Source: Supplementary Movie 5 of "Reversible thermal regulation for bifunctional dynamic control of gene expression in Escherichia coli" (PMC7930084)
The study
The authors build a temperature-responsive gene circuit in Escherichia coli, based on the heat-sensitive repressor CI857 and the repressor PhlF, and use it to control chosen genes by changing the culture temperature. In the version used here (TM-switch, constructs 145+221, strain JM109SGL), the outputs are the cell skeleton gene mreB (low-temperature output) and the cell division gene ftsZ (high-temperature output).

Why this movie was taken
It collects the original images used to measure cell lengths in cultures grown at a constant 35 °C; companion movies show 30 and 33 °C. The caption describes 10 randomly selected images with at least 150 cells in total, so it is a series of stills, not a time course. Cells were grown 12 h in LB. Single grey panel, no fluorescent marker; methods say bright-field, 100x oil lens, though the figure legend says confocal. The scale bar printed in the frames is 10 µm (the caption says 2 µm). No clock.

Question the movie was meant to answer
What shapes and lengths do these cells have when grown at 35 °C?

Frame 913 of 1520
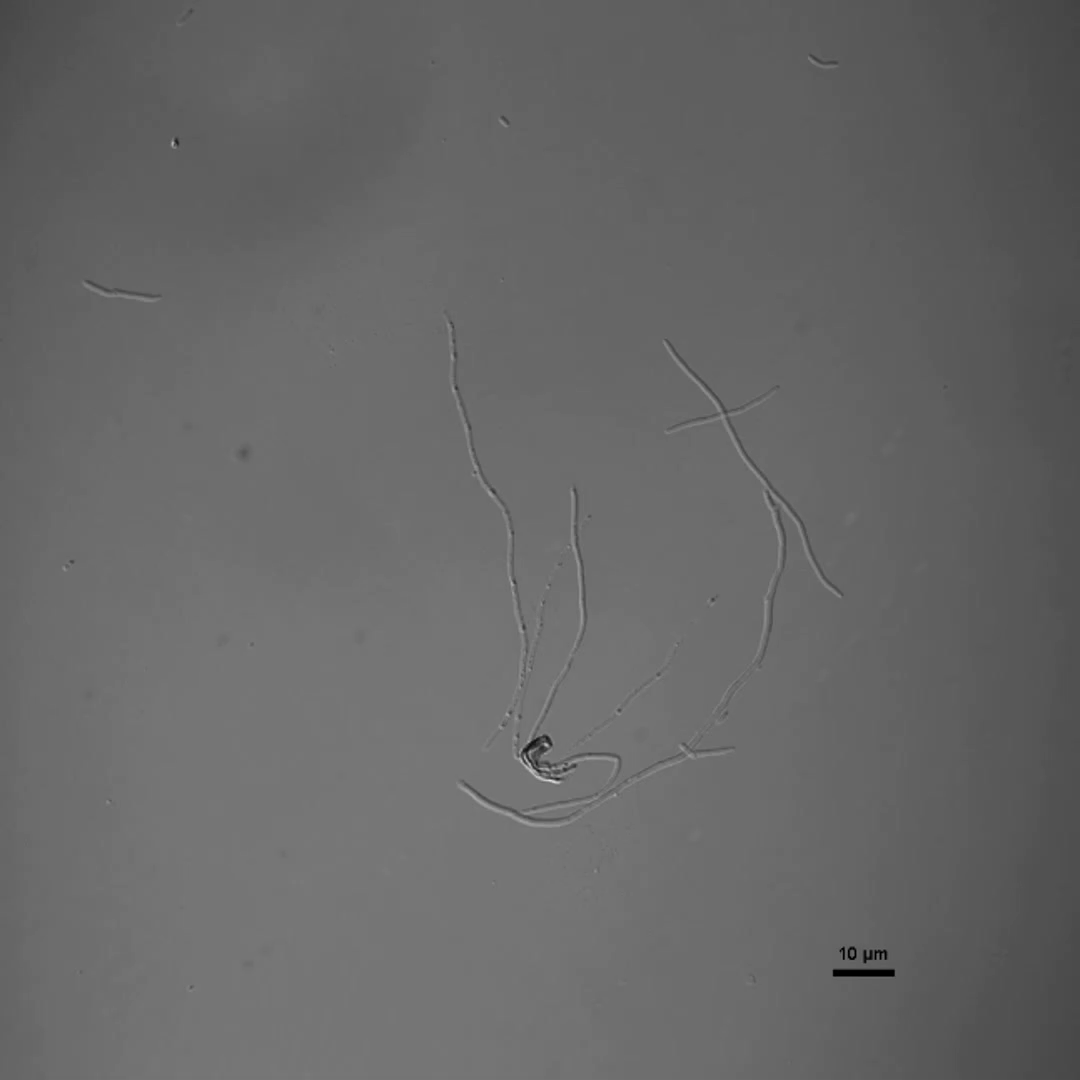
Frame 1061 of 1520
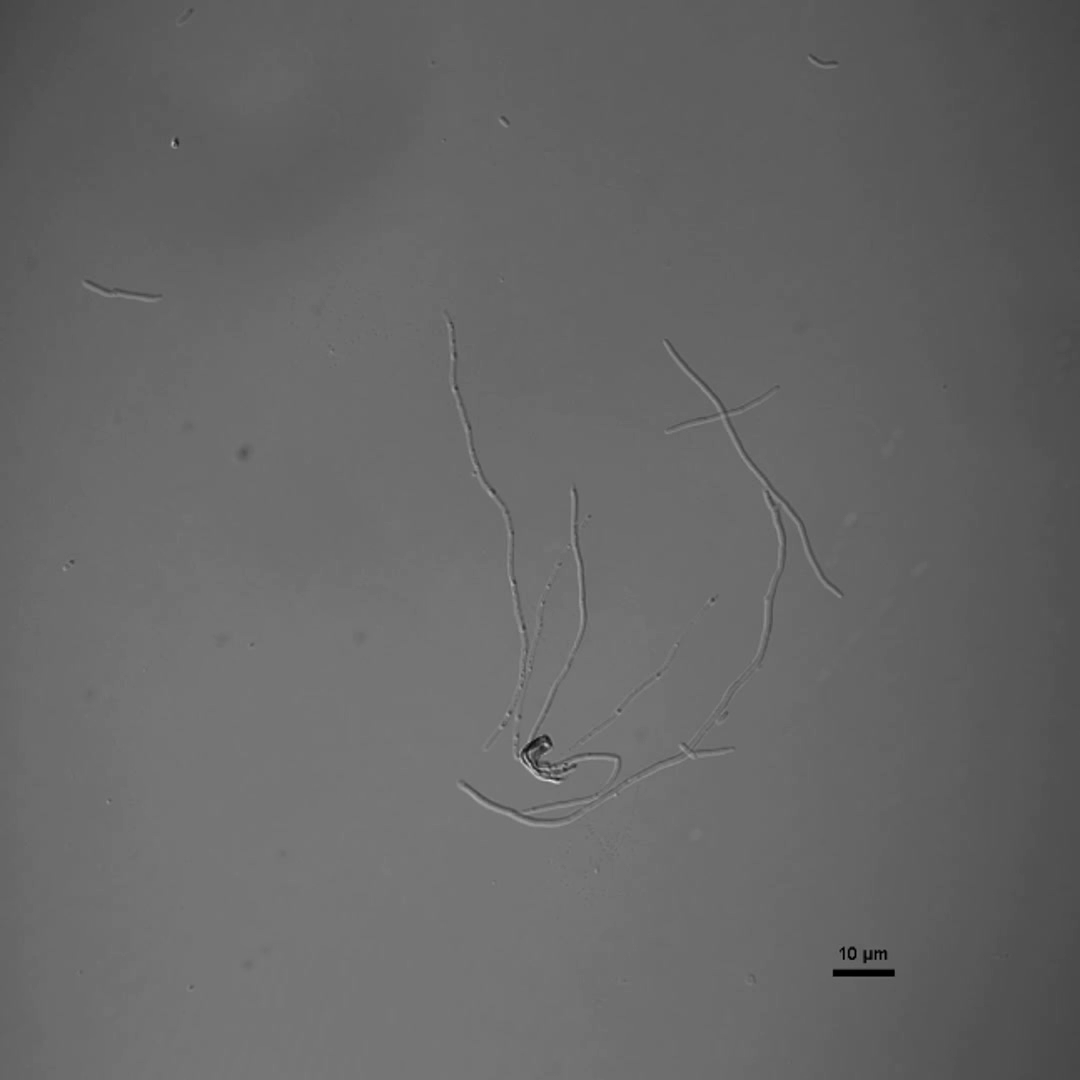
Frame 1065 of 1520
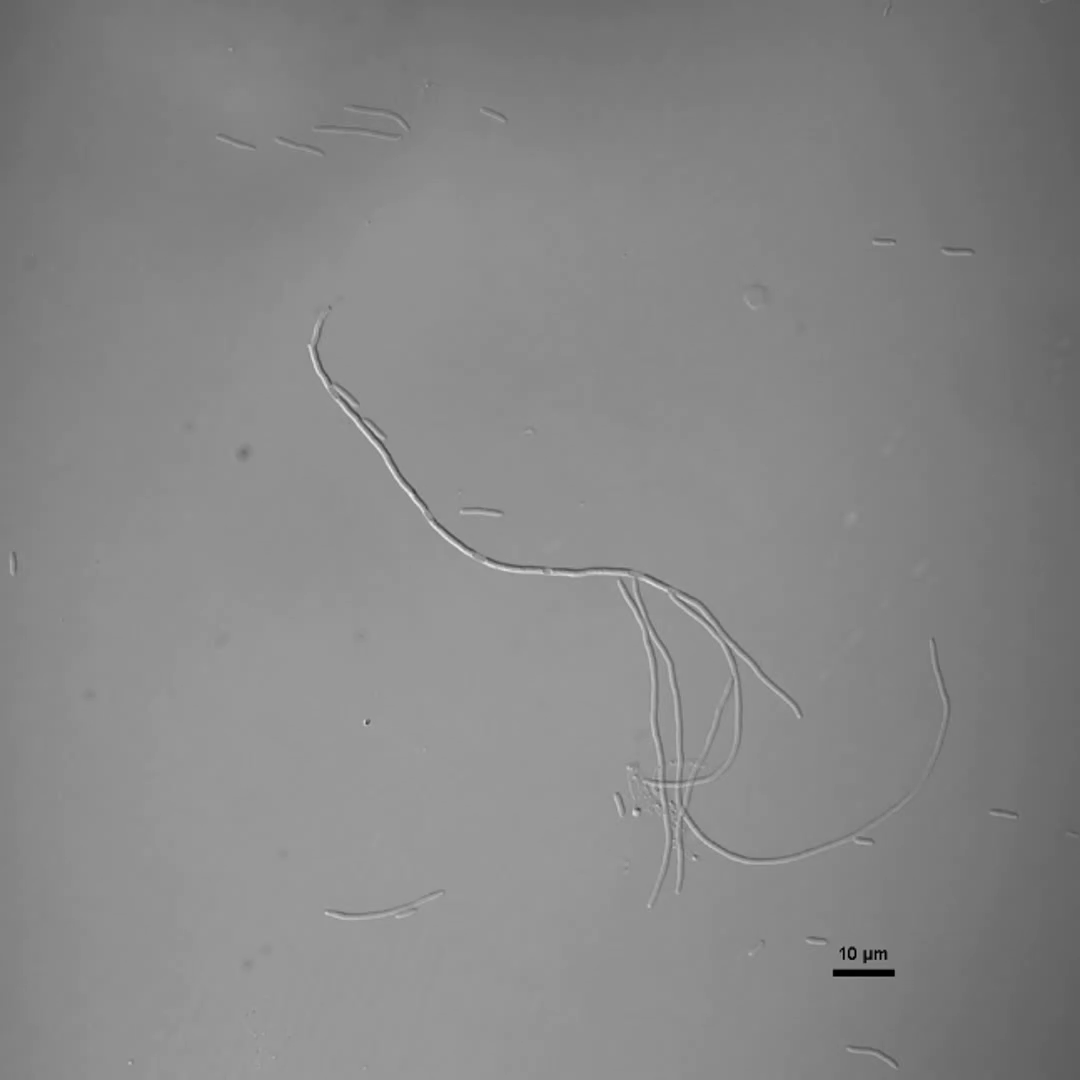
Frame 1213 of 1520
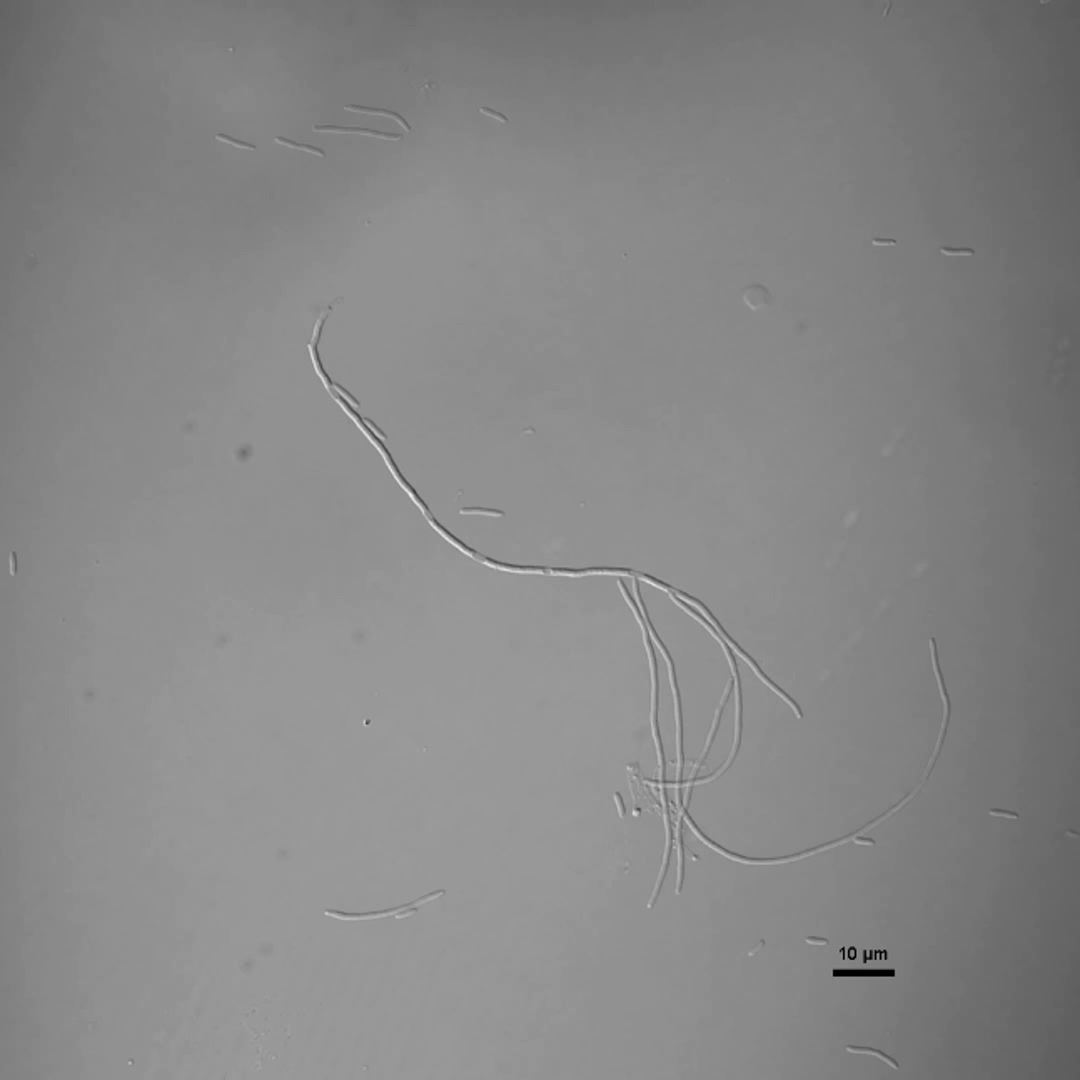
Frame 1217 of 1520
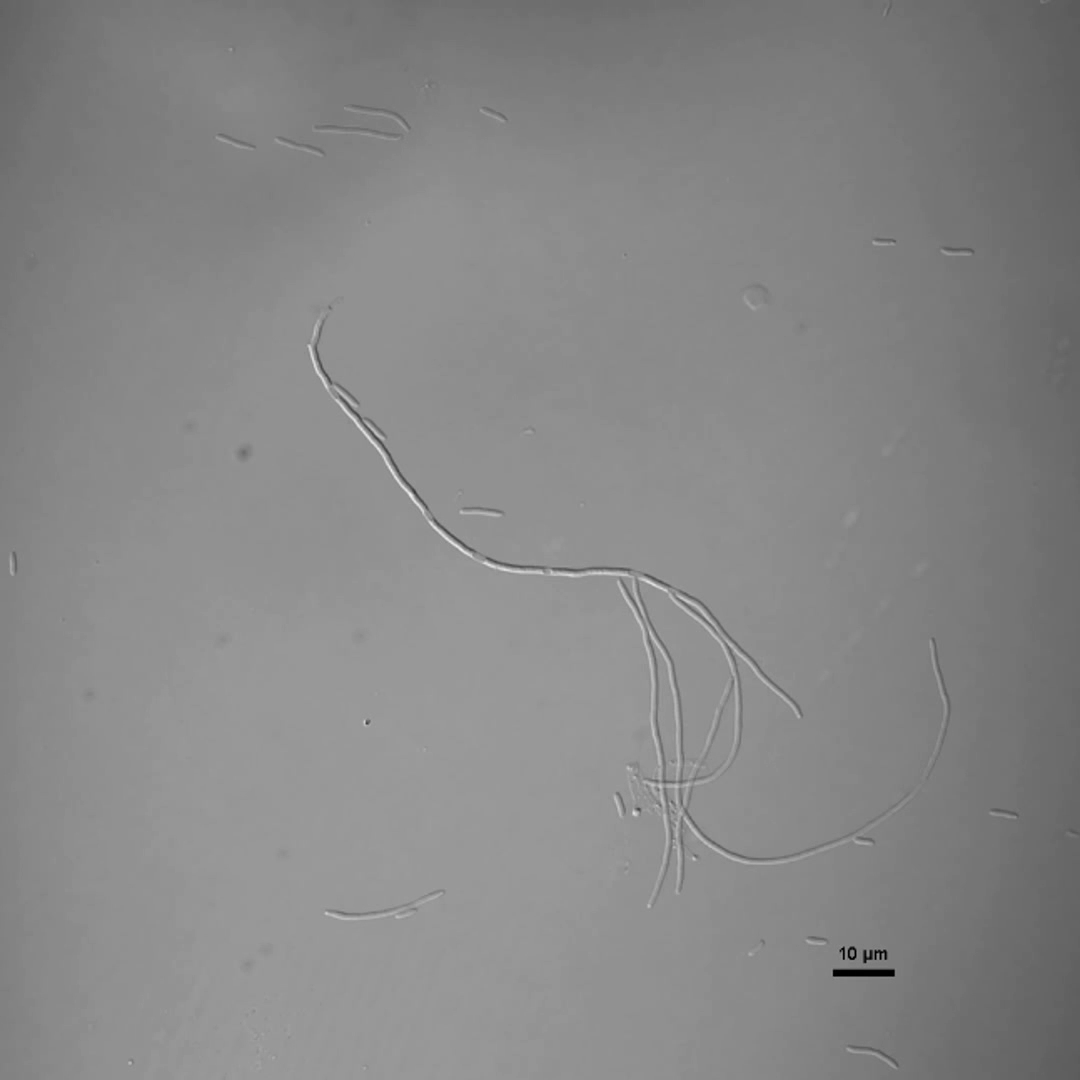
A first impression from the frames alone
A very long structure has pale gaps, a blunt joint and a fading terminal segment, so it may be a chain sealed into compartments. Seen: short pale gaps interrupt the body without a change of direction, several of them roughly 7–14 µm apart. Near the free end the solid cell stops at a kink in a blunt end, and a paler segment of about 6–7 µm continues into a broken tail with a granule. Known: E. coli can complete septation while daughters remain attached, and a septum isolates cytoplasm. Inference: part of the extreme length may come from failed separation rather than failed septation, and one compartment may have emptied while its neighbour stayed full. Chance end-to-end contact, plasmolysis or local condensation could look alike.

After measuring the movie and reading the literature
One very long bacterial 'fiber' has pale gaps
One bacterial 'fiber' about 110 micrometres long has five pale gaps, at least two of them bridged by a faint outline, so its dense contents lie in pieces; the pictures cannot tell whether the contents shrank apart or were already divided by cross-walls.

The decisive test, a stain for membrane, wall or DNA, does not exist in this material, so sealed compartments can be neither shown nor excluded. What follows concerns one structure in one still, repeated for about 150 frames. It is the picture used for 35 °C in Fig. 4b.

The gaps are real. In about 109 µm from kink to far end, relief contrast drops at five places to 0.28-0.40 of its flanks, without a change of direction. The pieces between are about 10, 26, 12, 12 and 15 µm, wider than the reader's range. The free end has the reported blunt, offset kink, a paler segment of about 5 µm and a granular tail; two abutting cells could also look like that kink.

Does anything join the pieces? Beyond 11 free cell ends, contrast falls to a median 0.04 of the body by 0.7 µm and 0.03 by 0.9 µm. Two clean gaps still hold 0.36 and 0.28 at their centres, with two edges at about body width, so something bridges them. The other three do not help: one is too narrow, two have neighbours.

The feature is not general. Of 13 other traces, about 840 µm, 11 were not flagged and two were flagged only in weak-relief stretches. The claim that fibers form at 35 °C stands.

For mechanism, Movie 7 offers one filament of two followed. It stops elongating, then opens three gaps while its span shrinks 6% and its dark contents 19%; a rod beside it keeps its length. That is shrinkage, not growth-driven division. Against using it as a model, optics and culture differ and no bridging outline is visible there. Retraction in a dying filament remains the best account, at about 55%, supported by ghosts and debris in the culture. Septa may or may not set the break points: ordinary plasmolysis detaches mainly at poles, and related long cells can divide at several sites.

The paper prints the image but no passage read mentions the gaps. The nearest opened paper describes long, translucent dead E. coli filaments. What is left as new is small: a single gapped filament, and a caution that, if it was scored as one cell, one of the largest lengths may join several pieces. How it was scored is not stated. Staining and photobleaching across gaps would decide.

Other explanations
1. Chain of completed compartments in an unsplit envelope, with short or septal zones emptied, as sole cause: about 25%. For: abrupt edges, 10-26 µm pieces, rounded feature in the 67 µm gap, blunt offset end. Against: no constriction or cross-wall seen (unstained, so weak); 0 of 13 other filaments show it convincingly.
2. Separate cells lying end to end: about 12% for the body. For: the 67 µm gap and the kink fit it, cells lie alongside here, and Movie 7's pieces show no bridge. Against: 2 clean gaps hold 0.36 and 0.28 of flank contrast where 11 free ends fall to about 0.03; smooth alignment through five gaps.
3. Optical or compression artefact: about 3%. For: relief fades or reverses with direction in the right arc. Against: the gaps are short and sharp with no change in direction, and are visible in Fig. 4b.
4. Other, including local loss of contents or condensed bodies: about 5%. Dense dots in other filaments raise local contrast, opposite to these gaps.

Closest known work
Nearest: PMC9233674 (opened): very long uropathogenic E. coli filaments, many dying, the 'dead' ones translucent shells that do not extend. Same: long dying filaments and ghosts. Left as new here: one ftsZ-overexpressing filament with pale gaps between dense pieces, n = 1, mechanism untested.
PMC3325977 (opened): sucrose plasmolysis of E. coli, membrane detaches mostly at poles; same retraction type, different cells and trigger.
PMC4964105 (opened): JM109 with minCD deleted, long cells divide at several sites at once, high FtsZ lengthens cells; there the daughters come apart.
PMC5061873 (opened): FtsZ-deprived non-septate filaments with affected envelope integrity; opposite FtsZ dose.
PMC5533458 (abstract opening only): NlpD and amidases in daughter separation.

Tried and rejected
Orientation-dependent relief loss: real in the right arc, rejected for the main gaps. Blur from neighbouring ends: rejected for the 43.6 and 55.5 µm gaps, not for 67.2 µm. Culture-wide osmotic effect: not supported, 11 of 13 other traces unflagged. My first draft counted the 67.2 µm gap as clean; withdrawn after the free-end control. A check's reading of the first gap is contaminated by a rod, and its trace stops before the fifth gap. The step near frame 2500 in Movie 7 shifts the whole trace, so only frames from 2551 were compared.

